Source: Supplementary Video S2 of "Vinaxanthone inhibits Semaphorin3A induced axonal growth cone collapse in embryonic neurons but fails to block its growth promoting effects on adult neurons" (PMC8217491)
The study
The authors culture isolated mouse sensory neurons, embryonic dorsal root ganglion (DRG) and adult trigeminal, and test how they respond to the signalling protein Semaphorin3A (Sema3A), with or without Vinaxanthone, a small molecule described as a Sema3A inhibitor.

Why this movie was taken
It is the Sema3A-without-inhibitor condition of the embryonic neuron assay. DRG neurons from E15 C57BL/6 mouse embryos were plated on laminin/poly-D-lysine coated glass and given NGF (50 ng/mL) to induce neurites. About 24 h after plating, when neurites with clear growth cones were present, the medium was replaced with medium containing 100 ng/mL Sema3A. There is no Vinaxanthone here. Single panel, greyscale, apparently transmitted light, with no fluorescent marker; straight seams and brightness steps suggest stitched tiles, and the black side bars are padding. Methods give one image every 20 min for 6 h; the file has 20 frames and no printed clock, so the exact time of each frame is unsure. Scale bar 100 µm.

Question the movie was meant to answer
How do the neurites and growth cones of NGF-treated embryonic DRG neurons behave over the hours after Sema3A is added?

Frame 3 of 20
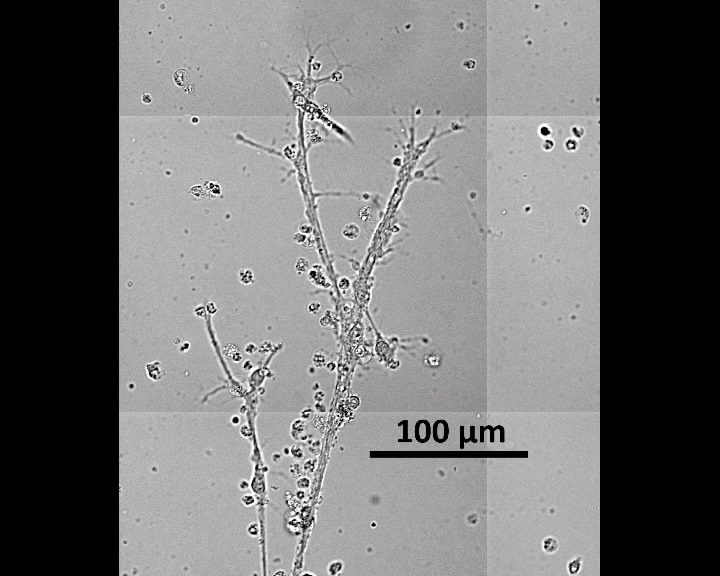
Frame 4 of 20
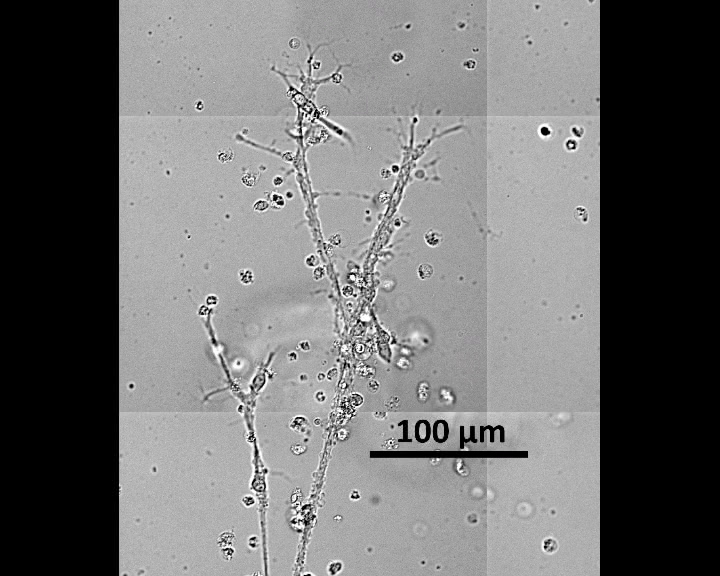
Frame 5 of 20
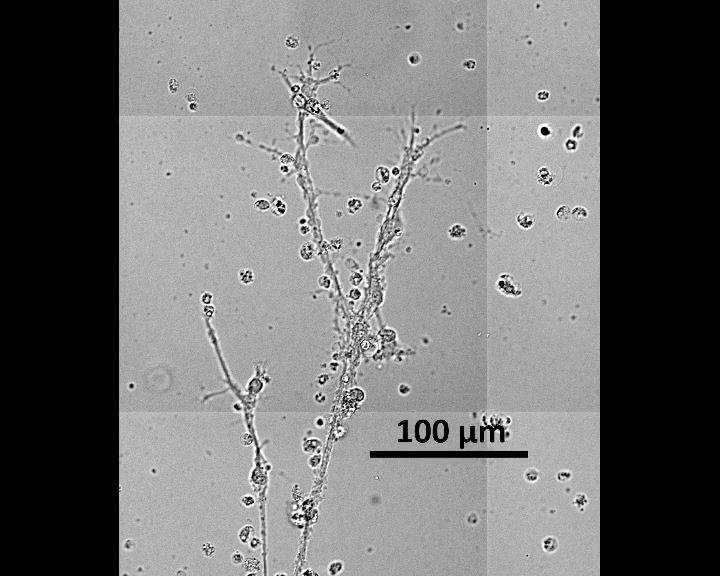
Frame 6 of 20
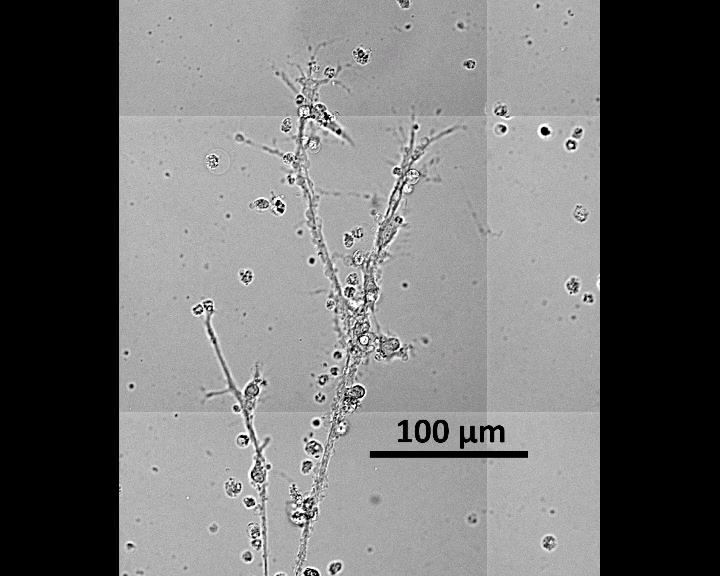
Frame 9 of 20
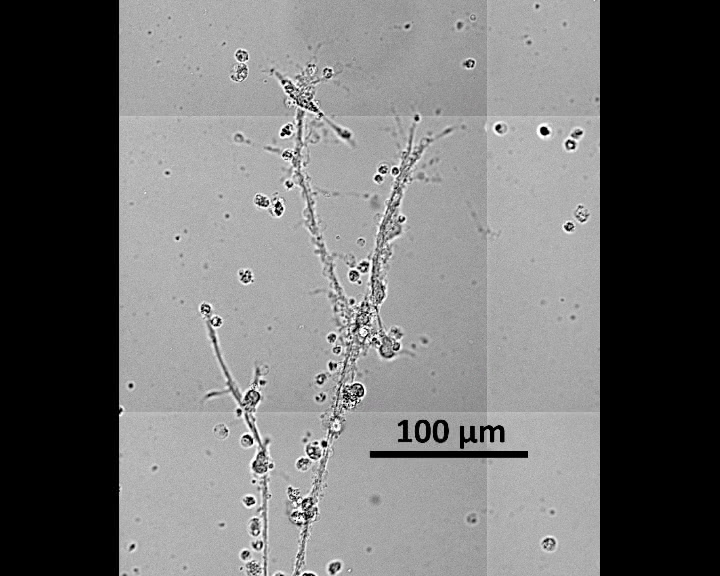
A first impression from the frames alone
Neighbouring bundles in the same medium take different routes: beading versus bulb retraction. The thick bundle blebs along its shaft from about frames 3-4 and ends as a bead chain lying largely along its original course. The thin bundle keeps a continuous, mostly smooth main shaft and its leading axon withdraws late with an oval swelling and a trailing thread. Sema3A is best known for growth-cone collapse and retraction, so whole-shaft blebbing of one bundle is not explained by that alone. Inference: the bundles may differ in neuron subtype, receptor level, prior health, damage outside the field, or contractile state.

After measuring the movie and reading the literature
Neighbouring nerve-fibre bundles deteriorate differently
In one dish of embryonic mouse sensory neurons given Sema3A, one thick bundle of nerve fibres blistered and became a chain of beads, while one thin bundle about 30-80 µm away kept a mostly smooth shaft and drew back one tip behind a swelling; the contrast is seen, but with one bundle of each kind its cause is untested.

The tests that would decide the cause (vehicle, medium-exchange and NGF-kept arms, many bundles, markers, the cell bodies) are absent and cannot be run on these files. What follows rests on one thick and one thin bundle in one movie.

The contrast is in the pixels. In frame 1 both bundles are smooth. By frames 3-5 rounded blebs stand out along the thick bundle; its roughness index rises from 0.51 to 0.78 in the left arm and 0.49 to 0.70 in the trunk. A dark thread survives in places to about frame 15, then the shaft becomes beads along its old course. The thin bundle, about 30-82 µm away, keeps a mostly smooth shaft; its leading axon rounds into a bulb near frame 16 and moves back about 11 µm by frame 20, trailing a thread. Drift is under a pixel.

Several measurements limit this. Early onset along the left arm is not uniform: 3 of 5 pieces rise by frames 3-4, while 2 of 5 show no lasting rise until frames 17-18; all 5 end rough. I therefore withdraw the idea of a near-synchronous onset. The index also reads high on blank background, so late trunk values depend on the images agreeing, which they do. The two outcomes are not a clean split: the thin bundle has a faded side branch and a few blebs, its lower trunk may roughen slightly late, and the thick bundle also loses branches and shortens. Yet the thin main shaft never becomes a bead chain, so one shared sequence is not shown either.

By eye, 0 of 2 other movies show blebbing or a bulb. Both contain Vinaxanthone, so Sema3A, handling, NGF loss and injury outside the view all remain possible. Methods do not state that NGF was kept; NGF loss alone looks too slow against published assays.

The paper describes collapse and regression. Fig. 1B shows the blebbed arms uncommented and crops out the thin bundle; Fig. 5 and the supplement do not address bundles. Each outcome is known: DRG axons retract after Sema3A, and degenerating DRG axons form membrane spheroids without synchrony. Only their side-by-side appearance in one Sema3A-treated field is left as new.

Verdict: the observation is real; unequal stage or severity of stress is the best reading (about 50%, inferred), and the first reader's list of causes is fair but untestable here. A practical point: collapse scoring alone would not separate a disintegrating bundle from a retracting one.

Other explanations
1) Damage or dying somata of the thick bundle outside the field, or medium-exchange stress, largely independent of Sema3A: about 28%. For: trunk and both arms all change by about frames 3-4 in at least part of their length; much debris. Against: the piece-by-piece test does not show uniform onset (3 of 5); no cut or soma seen; two Vinaxanthone fields stay smooth by eye, a weak control.
2) Subtype or receptor difference giving two responses to Sema3A: about 12%. For: text reports about 75% of DRG neurons positive for one plexin and TrkB, though text and legend disagree on PlexinA1 or PlexinA3. Against: a thick bundle should be a mixture of axons yet all 3 parts blebbed; Fig. 5 shows single somata, not bundles.
3) NGF loss at medium change as sole cause: about 6%. Methods do not say NGF was kept. Against: blebs by frames 3-5, about 40-80 min, while published withdrawal assays examine about 12-24 h.
4) Optical artefact or calibre alone: about 4%. Against: the same thick bundle is smooth in frame 1, drift is under a pixel, the thin shaft is sharp in the same frames.
Round-cell contact is not settled: cells touch the left arm at frames 3-5, which fits it; cells also line the thin trunk, which stays smooth, which does not. My automatic count failed.

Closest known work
Nearest: PMC6399429 (opened, passages): NGF-deprived embryonic mouse DRG axons form membrane spheroids before breakdown, with unsynchronised individual axons. Same morphology and asynchrony; different trigger, slower clock (12-24 h assays).
PMC2217550 (opened, passages): wild-type embryonic DRG axons retract over 3-4 h after Sema3A, with or without NGF; matches the thin bundle; no shaft blebbing in passages read.
PMC5785010 (opened, passages; same group): Sema3A collapse and retraction at 30-40 µm/h in E15 DRG, faster than the roughly 8 µm/h bulb here.
PMC7877462 (opened, passages): NGF- and BDNF-dependent DRG axons both bleb when deprived, by different signalling.
Abstract only: PMC7508847 (spheroids before injury-induced breakdown, sympathetic neurons); PMC3390346 (retraction as opposed to degeneration, fly motor neurons).
Left as new: only the side-by-side occurrence of both in one Sema3A-treated field, n = 1 pair.

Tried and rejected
Near-synchronous whole-bundle onset, kept in my first draft, was tested in 5 pieces of the left arm and not supported (3 of 5 early); withdrawn. The separation of 40-60 µm in that draft was not measured; now about 30-82 µm.
Texture-guided tracing jumped to adherent cells; trunk numbers discarded. Way-pointed tracing failed on the thin trunk at frames 9, 13, 17, and is poorly centred on the thick trunk around frames 18-19.
Control shafts: Vinaxanthone alone 0.06-0.11 except frames 4-5 (0.64, 0.24), where a cell enters. Vinaxanthone + Sema3A: first trace hit somata, 0.29-0.75; second gave 0.06 and 0.08 in frames 11 and 16, but 0.96 and 0.84 in frames 1 and 6, where the strip was blank background. So the index also reads high when no shaft is in the strip, and late thick-trunk values need the image check. Controls are also smoother partly through focus and contrast.
Automatic round-cell count found 0-2 where many are visible; discarded.
Searches for Sema3A shaft blebbing beside retraction found no direct match; titles and abstracts of open papers only.

